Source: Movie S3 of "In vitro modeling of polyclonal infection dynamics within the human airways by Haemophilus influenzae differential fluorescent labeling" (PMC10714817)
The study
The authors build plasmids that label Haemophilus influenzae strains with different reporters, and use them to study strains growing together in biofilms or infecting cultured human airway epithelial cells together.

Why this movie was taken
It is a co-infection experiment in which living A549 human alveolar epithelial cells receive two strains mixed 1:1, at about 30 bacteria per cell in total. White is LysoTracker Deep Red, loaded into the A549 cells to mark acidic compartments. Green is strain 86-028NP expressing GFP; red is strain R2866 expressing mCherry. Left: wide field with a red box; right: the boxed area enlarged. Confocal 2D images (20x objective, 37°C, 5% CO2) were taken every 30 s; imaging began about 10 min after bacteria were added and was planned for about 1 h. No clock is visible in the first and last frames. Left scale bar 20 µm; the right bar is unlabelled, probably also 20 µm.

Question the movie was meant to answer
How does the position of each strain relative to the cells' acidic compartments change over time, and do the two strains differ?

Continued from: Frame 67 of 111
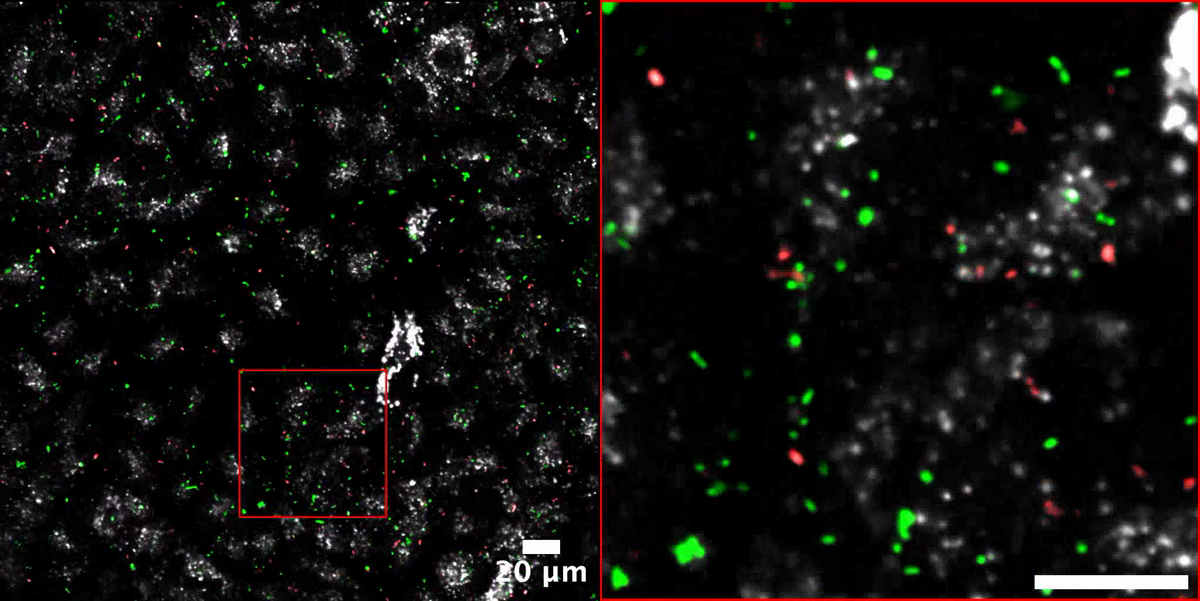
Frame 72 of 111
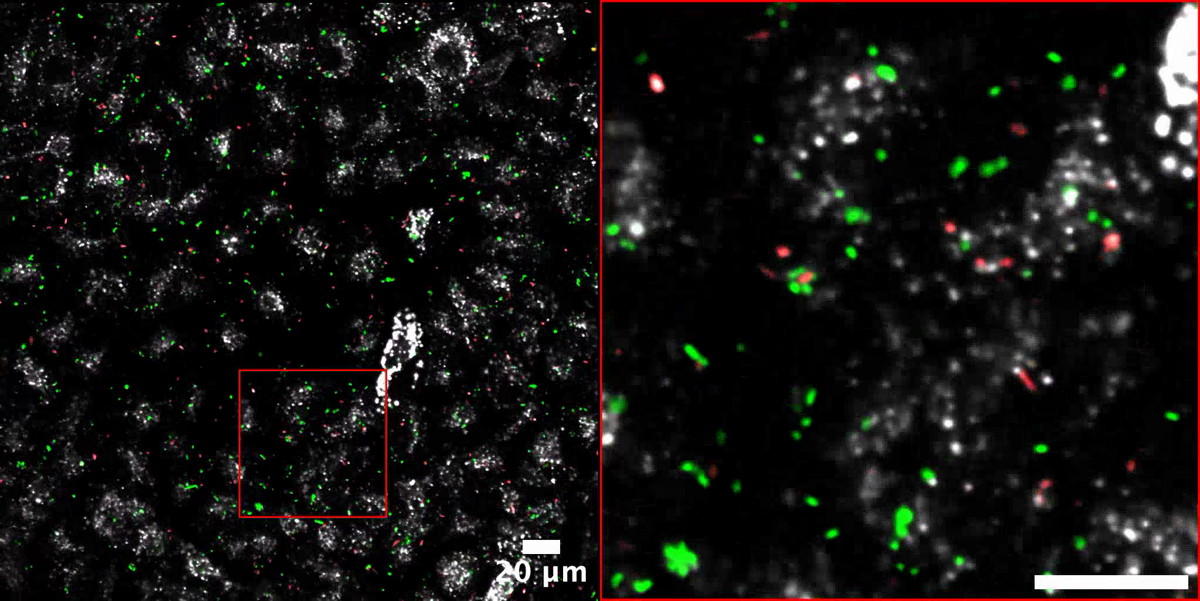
The A549 acidic organelles keep touching attached bacteria of both strains, and the longest 86-028NP association lasts another 2.5 min. LysoTracker signal around that cell shifts from covering it to lying mainly along one side, while the bacterium stays put and its GFP persists. This looks more like organelles pressing against or passing beneath it than a vacuole evenly enclosing it, though vesicles docking on a vacuole could do the same.

R2866 shows comparable contacts. The lower-cell rod lies flat with an acidic spot at each pole for about 1.5 min, then the outer spot separates, again favouring loose association. At the upper cell's lower edge, an organelle ends up between two R2866 cells, whereas a nearby 86-028NP cell loses its overlap.

In the gap beside that cell, an attached 86-028NP cell that had been alone there for many minutes gains company. A blurred 86-028NP clump lies about 9 µm away at first, and 30 s later a large clump covers the attached cell, then spreads within 1 min into two bodies that stay. A drifting clump probably caught on the resident bacterium, so bacteria already attached may act as landing sites; division would take longer. Neither entry nor a strain difference is established.

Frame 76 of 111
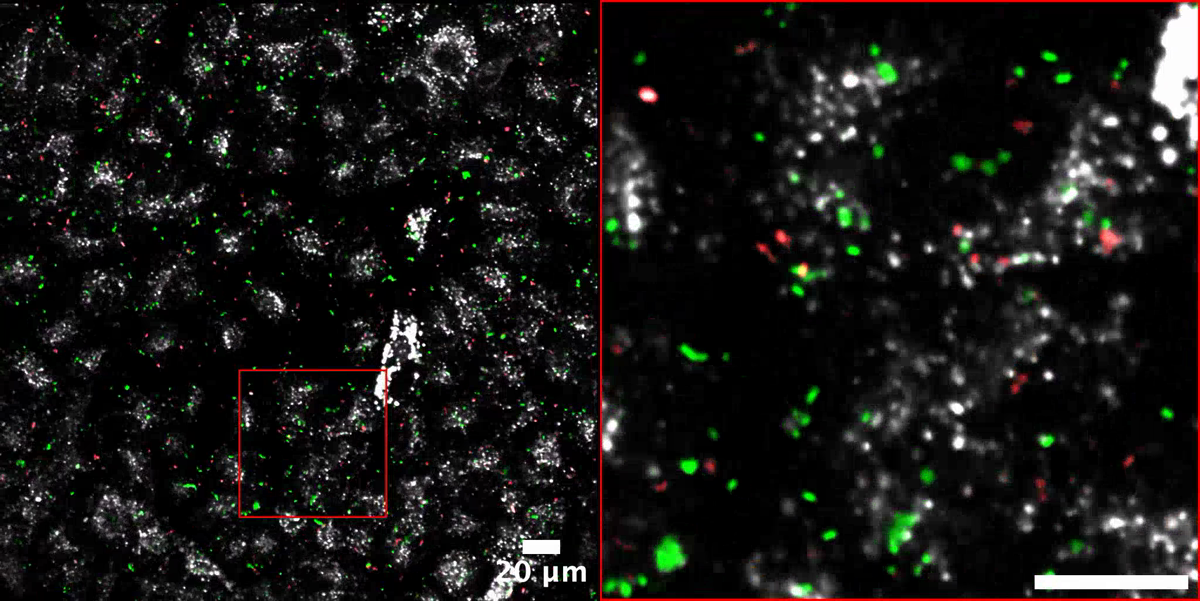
The A549 acidic organelles at the upper cell's lower edge line up and carry LysoTracker signal onto both strains. The organelle between two R2866 cells joins a branching line about 1 min in, which breaks up and then re-forms as a straight row. An 86-028NP cell first touches the line from below, then lies within the row, having shifted 2-3 µm. Vesicles aligned on microtubules probably make this pattern, though tubular lysosomes could too; co-movement in a shared compartment remains possible.

The long-associated 86-028NP cell stays largely covered, which slightly weakens my reading of organelles pressing on one side, and its GFP persists. The strongest R2866 counterpart lies away from the organelle clusters: LysoTracker-channel signal stays with it throughout as it shifts about 2 µm. This cell has carried that signal since the first frame, about 10 min after infection, and it is among the brightest mCherry cells; a drifting R2866 body of similar brightness showed the same. mCherry bleed-through is therefore more likely than an acidic vacuole, although dye uptake by a damaged bacterium would also fit.

The lower-cell R2866 rod pivots while its two acidic spots stay put, so the contact is loose. Neither strain clearly leads.

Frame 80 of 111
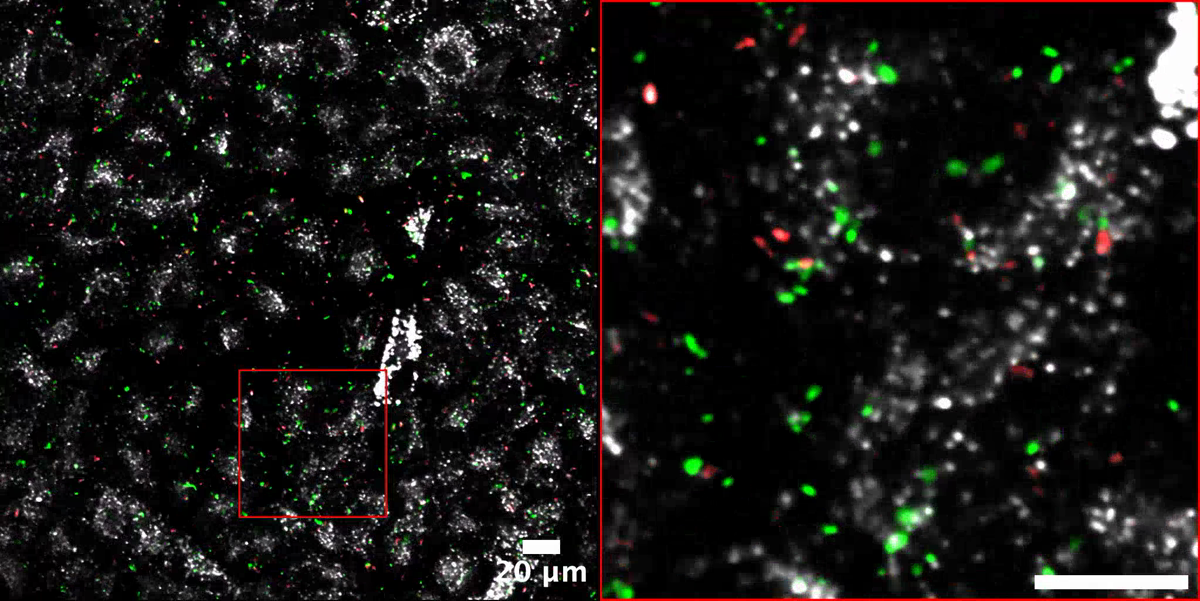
The A549 acidic organelles now separate associations that follow a bacterium from those that merely cross it. The 86-028NP cell in the row stands upright as the row breaks, then tilts and stands again, and LysoTracker signal stays on it or at its upper pole. That favours a linked organelle or shared compartment over chance alignment, although neither shows entry. The isolated R2866 cell also keeps its signal as it turns upright, as it would if its own bright mCherry produced that signal.

Other contacts loosen. The large R2866 body at the same cell's edge loses its LysoTracker overlap as it narrows from a triangle to an oval, probably by pivoting. Around the long-associated 86-028NP cell, signal again lies mainly on one side, reviving the pressing-organelle reading.

The lower-cell R2866 rod pivots beside a stationary spot, and a large 86-028NP aggregate disappears within 30 s, so it was weakly attached. Neither strain clearly leads.

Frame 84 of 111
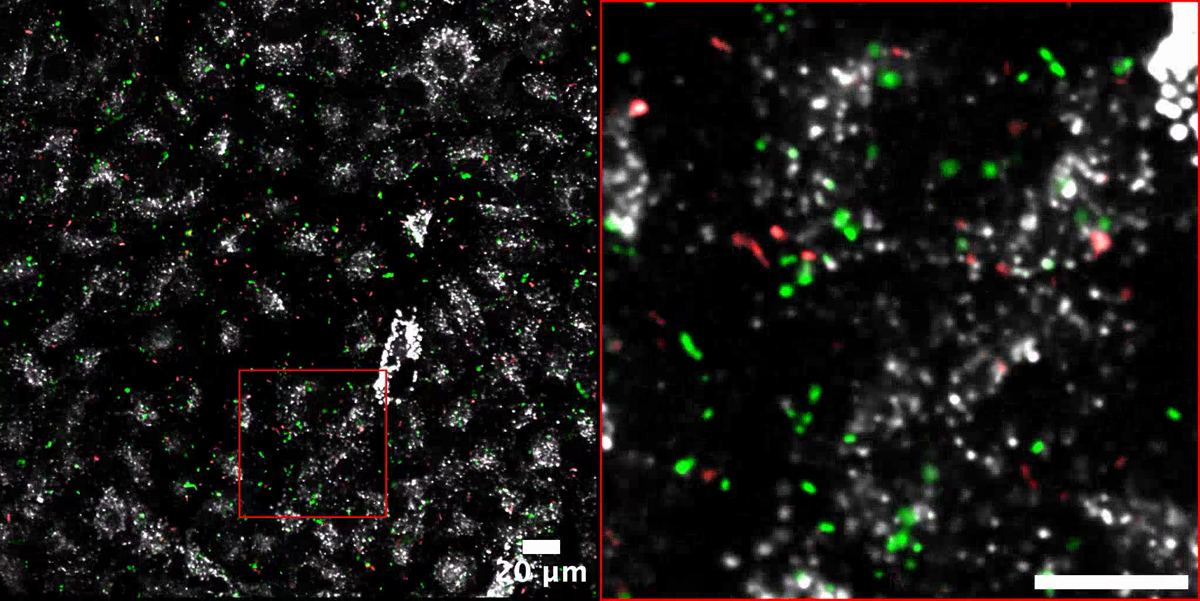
The A549 acidic organelles keep trafficking around attached bacteria, and the 86-028NP cell from the row still carries LysoTracker signal after most of that row has scattered. The signal stays on it as it flattens, stands upright and flattens again, which favours a linked organelle or shared compartment, though entry remains unproven. The long-associated 86-028NP cell keeps one large acidic organelle on the same side throughout, so stable docking or close neighbouring fits better than passing vesicles.

R2866 contacts are more changeable. The lower-cell rod shifts about 3 µm off its acidic spot, which then moves inward to join other organelles, while the rod comes to overlap different LysoTracker signal. The large R2866 body broadens again and regains faint overlap, so its earlier loss was reversible.

In the intensely loaded cell, the merged mass resolves at its edge into several round compartments about 2 µm across, probably through redistribution or separation of swollen organelles. Neither strain clearly leads.

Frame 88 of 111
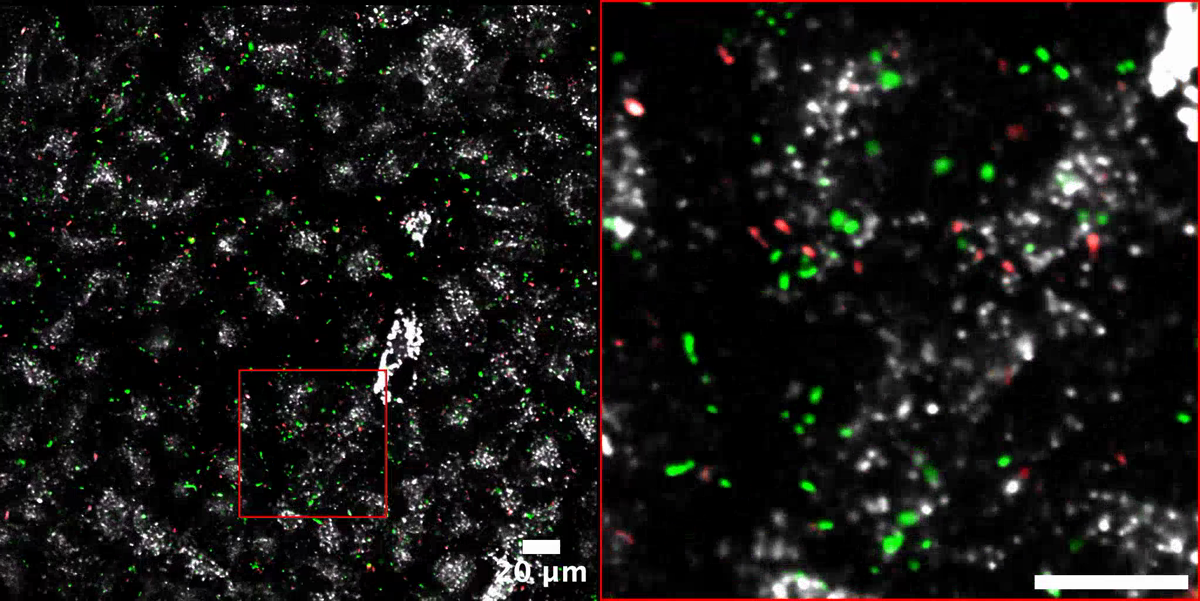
The A549 acidic organelles now part from the 86-028NP cell that had looked most firmly linked to them. The cell from the row is fully covered by LysoTracker signal for about 1 min, then within 30 s lies about 2 µm away beside an elongated acidic body, with clear GFP and little overlap. My shared-compartment reading therefore weakens; a docked or tethered organelle that let go fits better, although a different bacterium could have come into focus.

The long-associated 86-028NP cell keeps its neighbour while the surrounding organelles regroup. The isolated R2866 cell also keeps its LysoTracker-channel signal as it tilts, which adds nothing against bleed-through. The lower-cell R2866 rod pivots and loses most of its overlap, while a small acidic organelle now sits between the large R2866 body and two 86-028NP cells.

In the intensely loaded cell, the round compartments crowd together again within 30 s, so their separation was not lasting. Neither strain clearly leads.

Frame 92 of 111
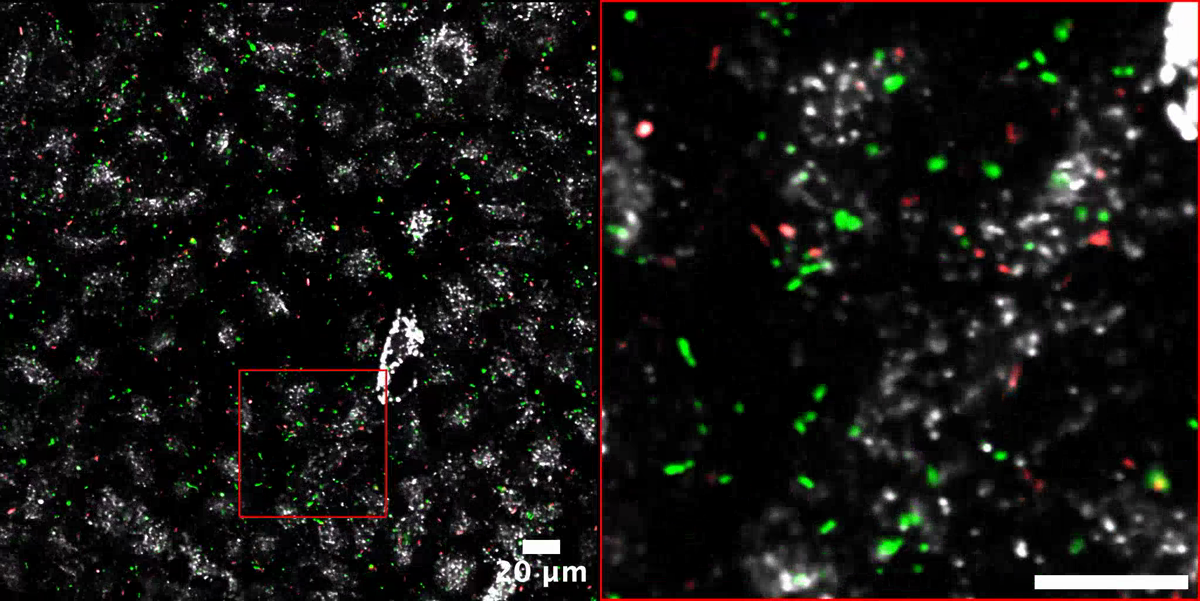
The A549 acidic organelles now give R2866 a clearer contact. At the upper cell's lower edge, an R2866 cell is overlapped by a strongly LysoTracker-positive body for about 1.5 min, which then ends on its opposite side as the bacterium flattens. An organelle docking and sliding past an attached bacterium fits this better than a stable vacuole.

Nearby, the 86-028NP cell that parted from its organelle stays put with little overlap, supporting release. The acidic organelle between the large R2866 body and two 86-028NP cells is gone, while the long-associated 86-028NP cell still keeps its neighbour. The isolated R2866 cell shifts about 3 µm and turns upright with its LysoTracker-channel signal, as bleed-through from its mCherry would require.

A body carrying both GFP and mCherry enters beside the lower-right cell and moves about 5 µm in its last 30 s, probably a loosely attached mixed-strain clump. Neither strain clearly leads.

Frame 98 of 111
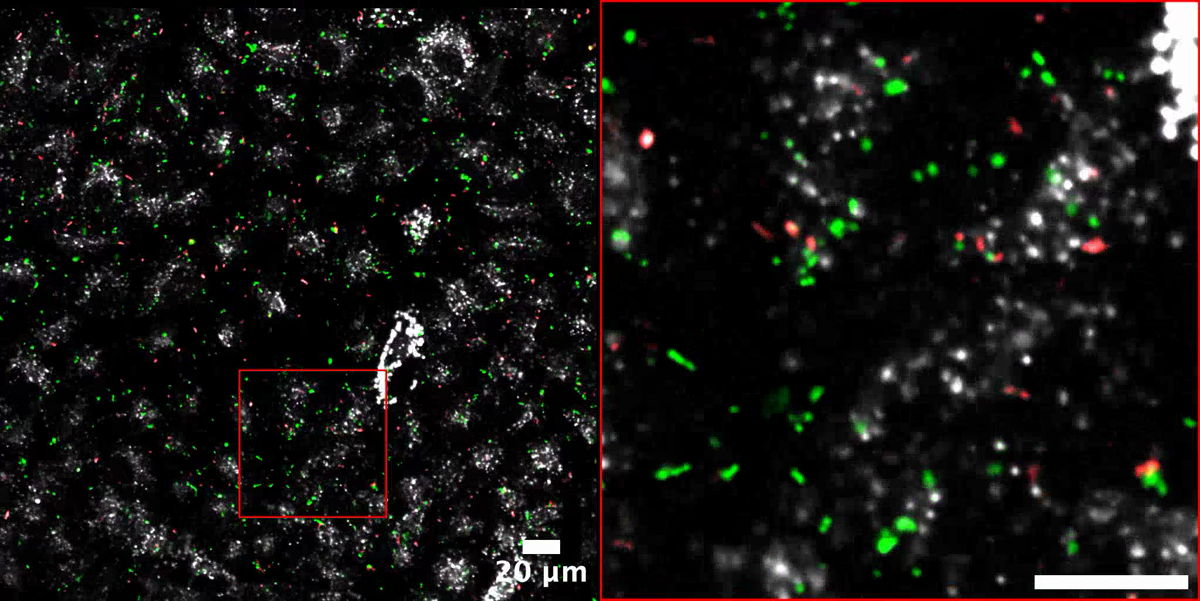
The A549 surface is now bringing the two strains together. At the upper cell's lower edge, an 86-028NP cell that starts beside acidic organelles moves about 5–6 µm to a small R2866 group, over half of it in one 30 s step, then stays there. It ends with little LysoTracker overlap, so rolling along the membrane or being pulled by a linked organelle that then let go would both fit. The bacterium could also have pulled itself: nontypeable H. influenzae makes type IV pili used for adherence and twitching in other work (PMC7253600), though no pili are marked here.

The body carrying GFP and mCherry beside the lower-right cell separates into adjoining parts, one of each strain. This supports a mixed-strain clump over reporter bleed-through, and its small displacement suggests firmer attachment.

LysoTracker contact remains temporary on the large R2866 body: signal caps it for about 1–1.5 min, then clears as it flattens. The long-associated 86-028NP cell still keeps its acidic neighbours. Shared sites therefore become clearer, but entry and a strain difference do not.

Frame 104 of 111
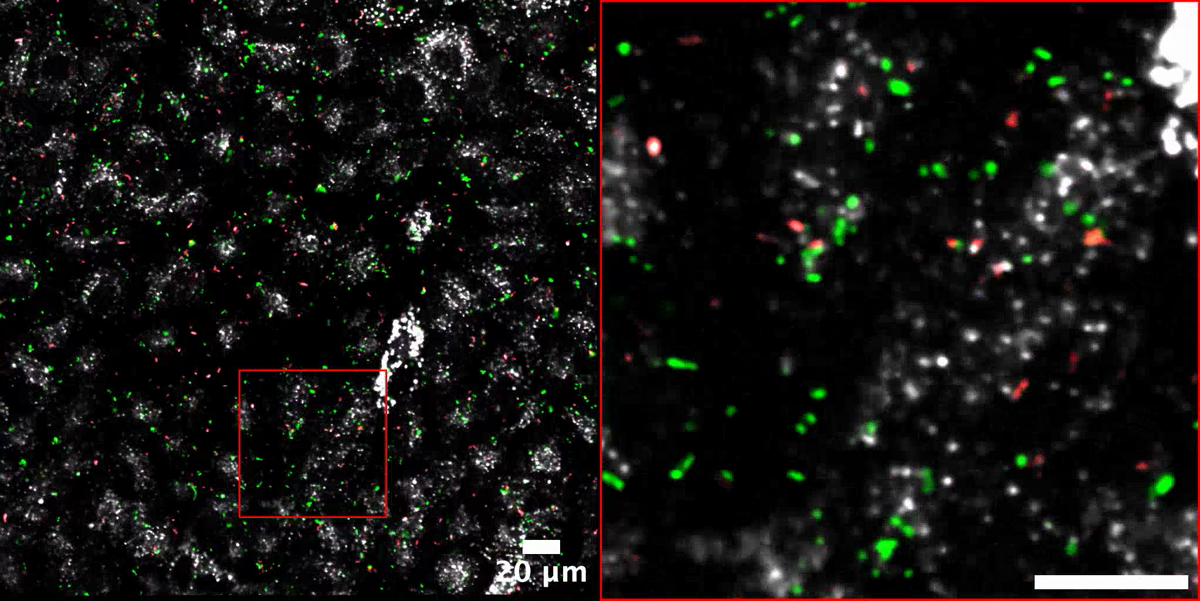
The A549 acidic organelles exchange partners within one mixed-strain site at the upper cell's lower edge. An 86-028NP cell beside R2866 gains strong LysoTracker overlap for about 1–1.5 min, then moves roughly 4 µm away in the last minute with GFP still clear; the acidic body ends against R2866 instead. An organelle moving between attached bacteria fits better than a vacuole maturing around either one, though vertical overlap remains possible.

The large R2866 body on the same cell is capped and nearly covered by LysoTracker signal, then clears. A rounded 86-028NP body next arrives within 30 s and overlaps it, so this new mixed contact probably formed by landing, not growth.

The mixed clump near the lower-right cell has largely come apart: 86-028NP remains while its R2866 partner dwindles and separates, so my firmer-attachment reading does not hold for R2866. The long-associated 86-028NP cell keeps its acidic neighbours; the isolated R2866 cell keeps its signal too, but that is probably bleed-through. Neither strain clearly leads.

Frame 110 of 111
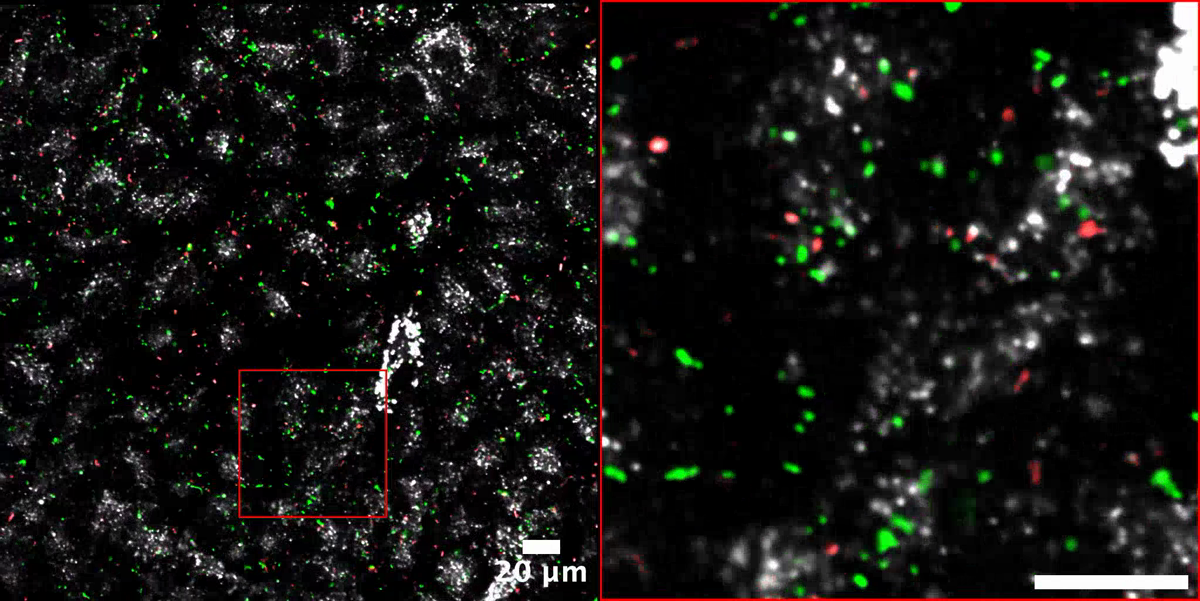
By about 65 min after the bacteria were added, A549 acidic organelles still exchange contacts with both strains, with no clear capture into stable acidic vacuoles. The large R2866 body loses its GFP overlap within 30 s while two 86-028NP cells remain beside it, so the mixed contact I described was brief.

At the nearby mixed site, LysoTracker signal covers an R2866 cell, shifts to its other side and separates as the bacterium flattens. The adjacent 86-028NP cell drifts about 4 µm, its GFP still clear. The lower-cell R2866 rod overlaps LysoTracker signal for one frame, then keeps pivoting. Organelles passing attached bacteria fit all three.

One 86-028NP cell on the upper-left cell stays LysoTracker-positive and nearly stationary, so an acidic vacuole or overlap remains possible there. The isolated R2866 cell also stays positive, but its brightness makes mCherry bleed-through the likelier cause. Other A549 work measured entry only after 2 h of infection (PMC4849778), so this hour probably shows mainly adhesion, with no strain difference established.

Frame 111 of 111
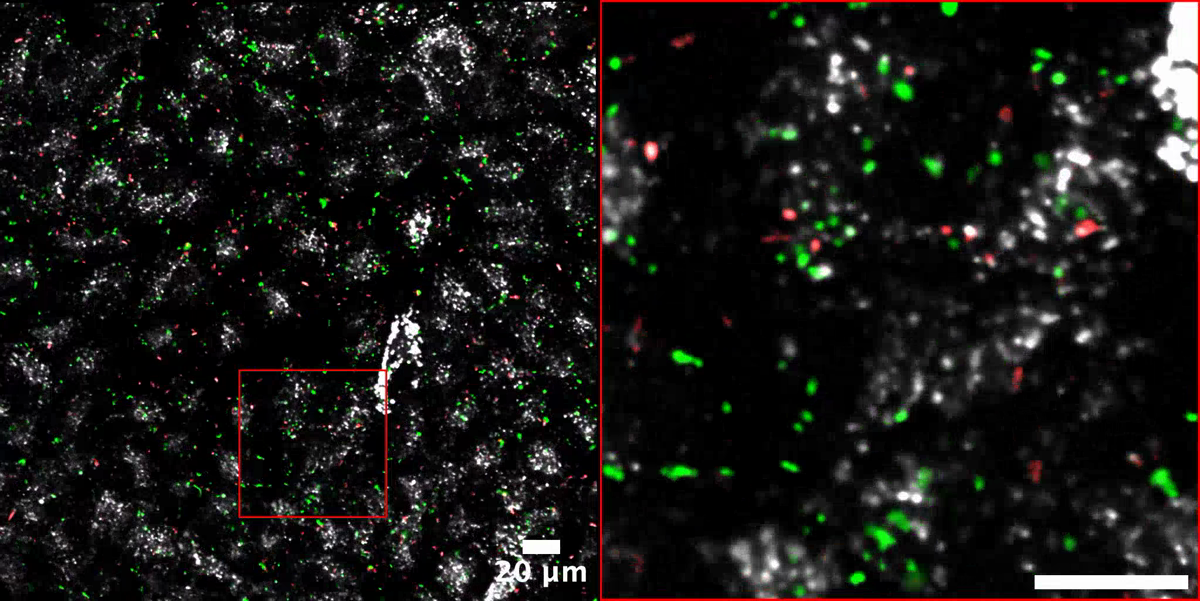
Over this last 30 s, the A549 acidic organelles regroup while most attached bacteria of both strains move by no more than 1–2 µm, as expected if vesicle traffic makes and breaks most contacts. At the mixed site, LysoTracker signal again lies over the R2866 cell as that cell shortens, probably by pivoting upright. The separation in my last note was therefore not lasting: an organelle loosely docked to this bacterium fits better than one that had left, though vertical overlap remains possible.

Nearby, the short row of organelles breaks up, and the 86-028NP cell overlapping its end is lost from view, by leaving focus or detaching. The large R2866 body stays beside its two 86-028NP neighbours as an acidic organelle appears close by. The isolated R2866 cell keeps its signal while shifting about 1 µm.

The movie thus ends with both strains near acidic compartments, but without demonstrated entry or a strain difference.

